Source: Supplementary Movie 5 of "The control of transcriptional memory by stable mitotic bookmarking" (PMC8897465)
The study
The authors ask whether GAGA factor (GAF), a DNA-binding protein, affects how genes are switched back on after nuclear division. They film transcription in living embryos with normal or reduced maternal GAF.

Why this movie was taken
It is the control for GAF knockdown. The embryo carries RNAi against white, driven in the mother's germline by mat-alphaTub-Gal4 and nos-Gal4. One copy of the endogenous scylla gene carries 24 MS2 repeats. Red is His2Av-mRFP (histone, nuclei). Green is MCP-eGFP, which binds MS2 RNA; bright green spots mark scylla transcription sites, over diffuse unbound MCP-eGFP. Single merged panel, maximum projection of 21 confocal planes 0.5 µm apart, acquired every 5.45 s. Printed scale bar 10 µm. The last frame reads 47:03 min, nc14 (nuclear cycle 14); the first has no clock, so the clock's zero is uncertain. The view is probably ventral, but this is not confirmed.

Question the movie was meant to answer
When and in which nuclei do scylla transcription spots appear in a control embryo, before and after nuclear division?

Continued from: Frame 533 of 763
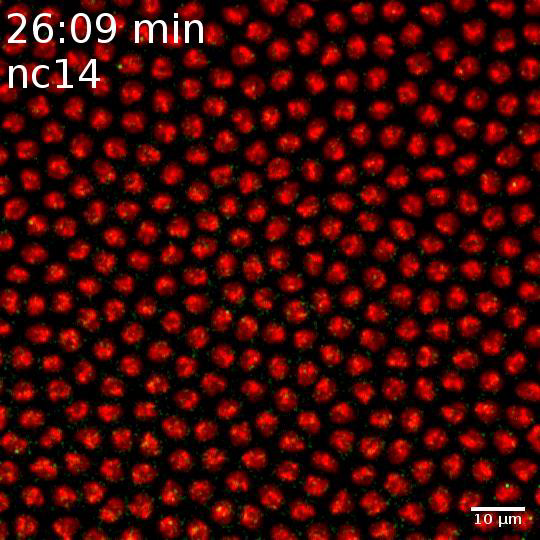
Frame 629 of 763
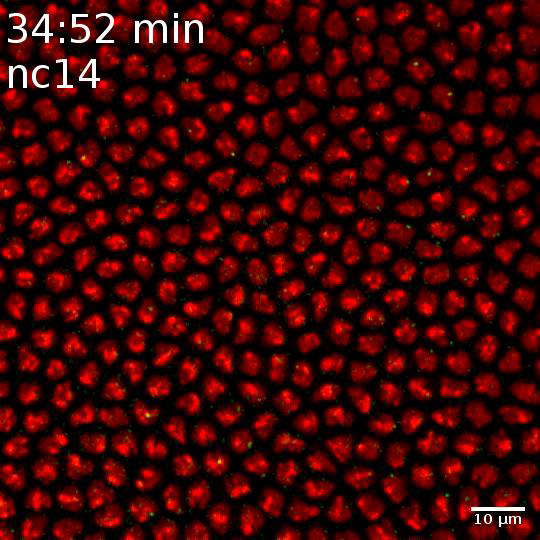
Scylla makes a small, partial return and then sinks back. Spots become more frequent from about 28 min, reach roughly 25–30 at once near 30 min, about one nucleus in ten, and are down to about 10–15 by 34:52. The earlier near-complete shutdown was therefore not permanent. The spots are scattered, though commoner toward one edge at the peak, and most are gone within a minute and a half, which suggests short bursts rather than a coordinated wave. The locus remains competent but is seldom activated.

The nuclei change from roundish to angular, lobed profiles, and nuclear-envelope folding probably contributes, since microtubules and lamina proteins such as Kugelkern drive it in other cellularizing embryos. They also look slightly broader, with narrower gaps. Part of that, and the dimmer His2Av toward one side, comes in a single step at about 30:40, when diffuse MCP-eGFP also drops by nearly a third. A change in focus or imaging is more likely than growth or bleaching, so the size change should not be overread; the rise in spots preceded the step and is not explained by it. Bright chromocentre-like patches remain and no chromosomes condense, so the embryo is still in nc14 interphase.

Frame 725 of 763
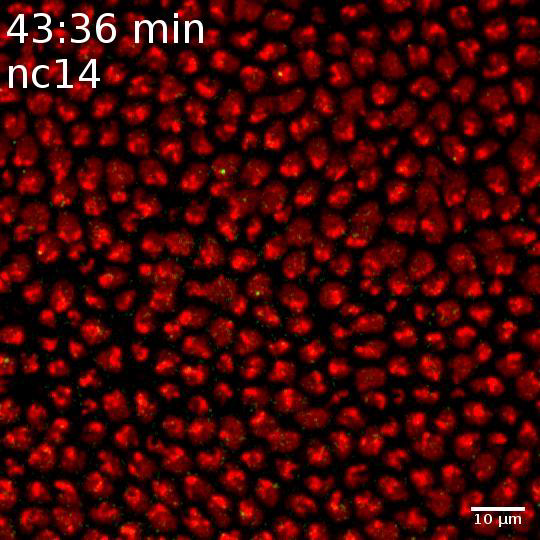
The nuclear layer loses its regular order, probably because cells finishing cellularization begin to change shape and carry nuclei to different depths as gastrulation starts. Nuclei stay evenly arrayed until about 37:47. By 39:14–40:41 a few look broader and dimmer in His2Av beside shrunken neighbours, and by 42:08–43:36 this spreads: profiles range from about 2 to 6 µm, some overlap in projection, and dark gaps open, most clearly across the middle and along one side. Small, bright profiles may be the chromocentre-rich apical ends of nuclei sinking below the imaged slab, since fly centromeres lie apically at this stage. If the view is ventral, apical constriction before furrow formation could drive this, but no furrow is resolved; tissue bending or nuclear damage remain possible.

Scylla firing stays rare, with about half a dozen clear spots now. One apparently shared nucleus is bright at 42:08 and 43:36, so sustained or repeated firing is still possible, though sinking nuclei may hide other spots. No chromosomes condense.

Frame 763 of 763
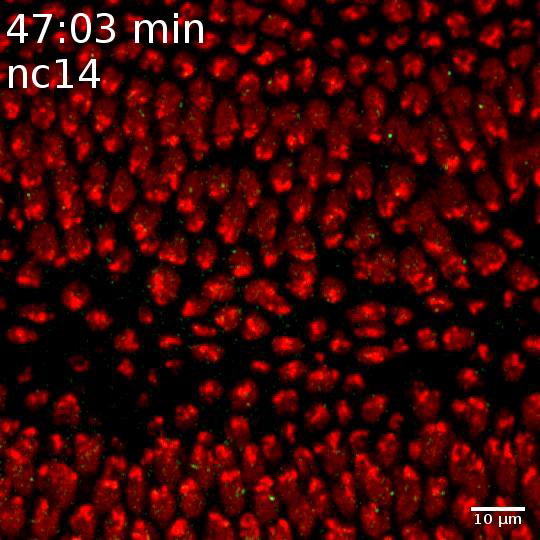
The embryo is probably starting to invaginate its mesoderm. A band roughly 20–25 µm wide empties of nuclei, first and most deeply at one end, while those remaining in it are small or squeezed along the band. In other embryos, apical constriction by medial actomyosin lengthens ventral cells and displaces their nuclei basally, which would carry them below the imaged slab.

Over the last two minutes, nuclei on both flanks appear as progressively longer profiles, the longest about 9–10 µm, with their chromocentre-rich ends pointing toward the band. Because these ends lie apically, flanking cells are probably tilting as constriction pulls their apices inward, as flanking cells do in other embryos (PMC8896829). This opposed polarity makes nuclear damage unlikely and supports a ventral view, as does a wild-type embryo filmed ventrally in the same study, which ends with a similar emptied band. The closed furrow is not seen. The tilt also exposes the nuclear elongation inferred earlier.

Scylla firing remains uncommon, but detectable spots roughly double at about 45:03, from about six to a dozen or more, mostly in the flanks. The abruptness suggests that tilting or a small focus change brought more loci into the imaged slab, though renewed firing is possible. One flanking nucleus shows a spot repeatedly from 43:36 to the end, supporting sustained or repeated firing; sunken nuclei cannot be scored.

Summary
The embryo is a syncytium whose nuclei divide in middle-first waves, and each mitosis silences scylla, which each interphase must then restart. The film opens as nc12 nuclei enter mitosis, with a few still transcribing; their spots were gone within about 75–80 s, and none was clear through metaphase. Nuclei had largely rebuilt by the time spots returned in nc13, from about 05:05. Activity spread until just over half of the nuclei carried a spot at once. As chromosomes condensed, MCP-eGFP filled the nuclei and spots went out, middle first, by metaphase.

Anaphase crossed the field around 16:35–17:40. New nc14 nuclei swelled while the nuclear layer compressed and re-expanded. Spots returned from about 04:10–04:32, and from about 07:00 to 13:30 roughly a third of nuclei were active at any moment, in changing sets. Without any mitosis, scylla then declined, one side first, to about 3% of nuclei from 20:20, with a small partial return near 30 min. Changing activators or repressors are likely causes. Nuclei later became irregular, and from about 42 minutes a band began emptying of nuclei, probably as mesoderm invagination started.

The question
The movie largely answers this. Before division, spots mark a few late-nc12 nuclei (frame 1) and, by the end of nc13, over half the nuclei across the field. No clear spots remain at metaphase and anaphase (frames 221, 233) or in newly formed nuclei (frame 263). Restart takes four to five minutes: faint spots near 05:05 in nc13, and first lasting candidates near 04:10–04:32 in nc14 (frame 295). In nc14 about 50 nuclei are active by 05:27, mainly in a broad middle band, and about one in three by 09:48 (frame 353). By about 14 minutes some 80% of nuclei had shown a spot lasting about 40 s or more, so most nuclei use the gene, in bursts. Nuclei were not tracked through division, so transcriptional memory cannot be judged. Weak bursts may go undetected, and GAF's role needs the knockdown for comparison.

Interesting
1. After the last division, the nuclear layer converged from about 00:10 to 02:30, then re-expanded by about 04:32. Outer nuclei came in by some 8 µm after being pushed out by only about 2 µm, so elastic return alone is unlikely; active contraction may add to it. A brief apparent surge near 01:38 coincides with an abrupt imaging change and should be discounted. A wild-type ventral embryo from the same study converges and re-expands in the same way, so the movement does not depend on the RNAi. The movement is clear, but its cause is not. Imaging myosin alongside nuclei, and inhibiting Rho kinase after anaphase, would test this.

2. Scylla faded on one side first during nc14, then almost everywhere. I am confident of the decline and fairly confident of the regional bias, since both halves started with similar numbers of spots, but bleaching and imaging depth could contribute. It may reflect patterned repression or loss of an activator. Single-molecule FISH in staged embryos, with anteroposterior and dorsoventral markers and a constitutive MS2 control, would separate these.

3. At the end, the chromocentre-rich ends of flanking nuclei point toward the emptying band from both sides (frame 763). This probably shows cells tilting as their neighbours constrict apically, as flanking cells do in other embryos (PMC8896829), so chromocentres could report cell tilt. I am confident of the orientation, less of the cause. Membrane and myosin markers with cross-sectional imaging, and twist or snail mutants, would test it.

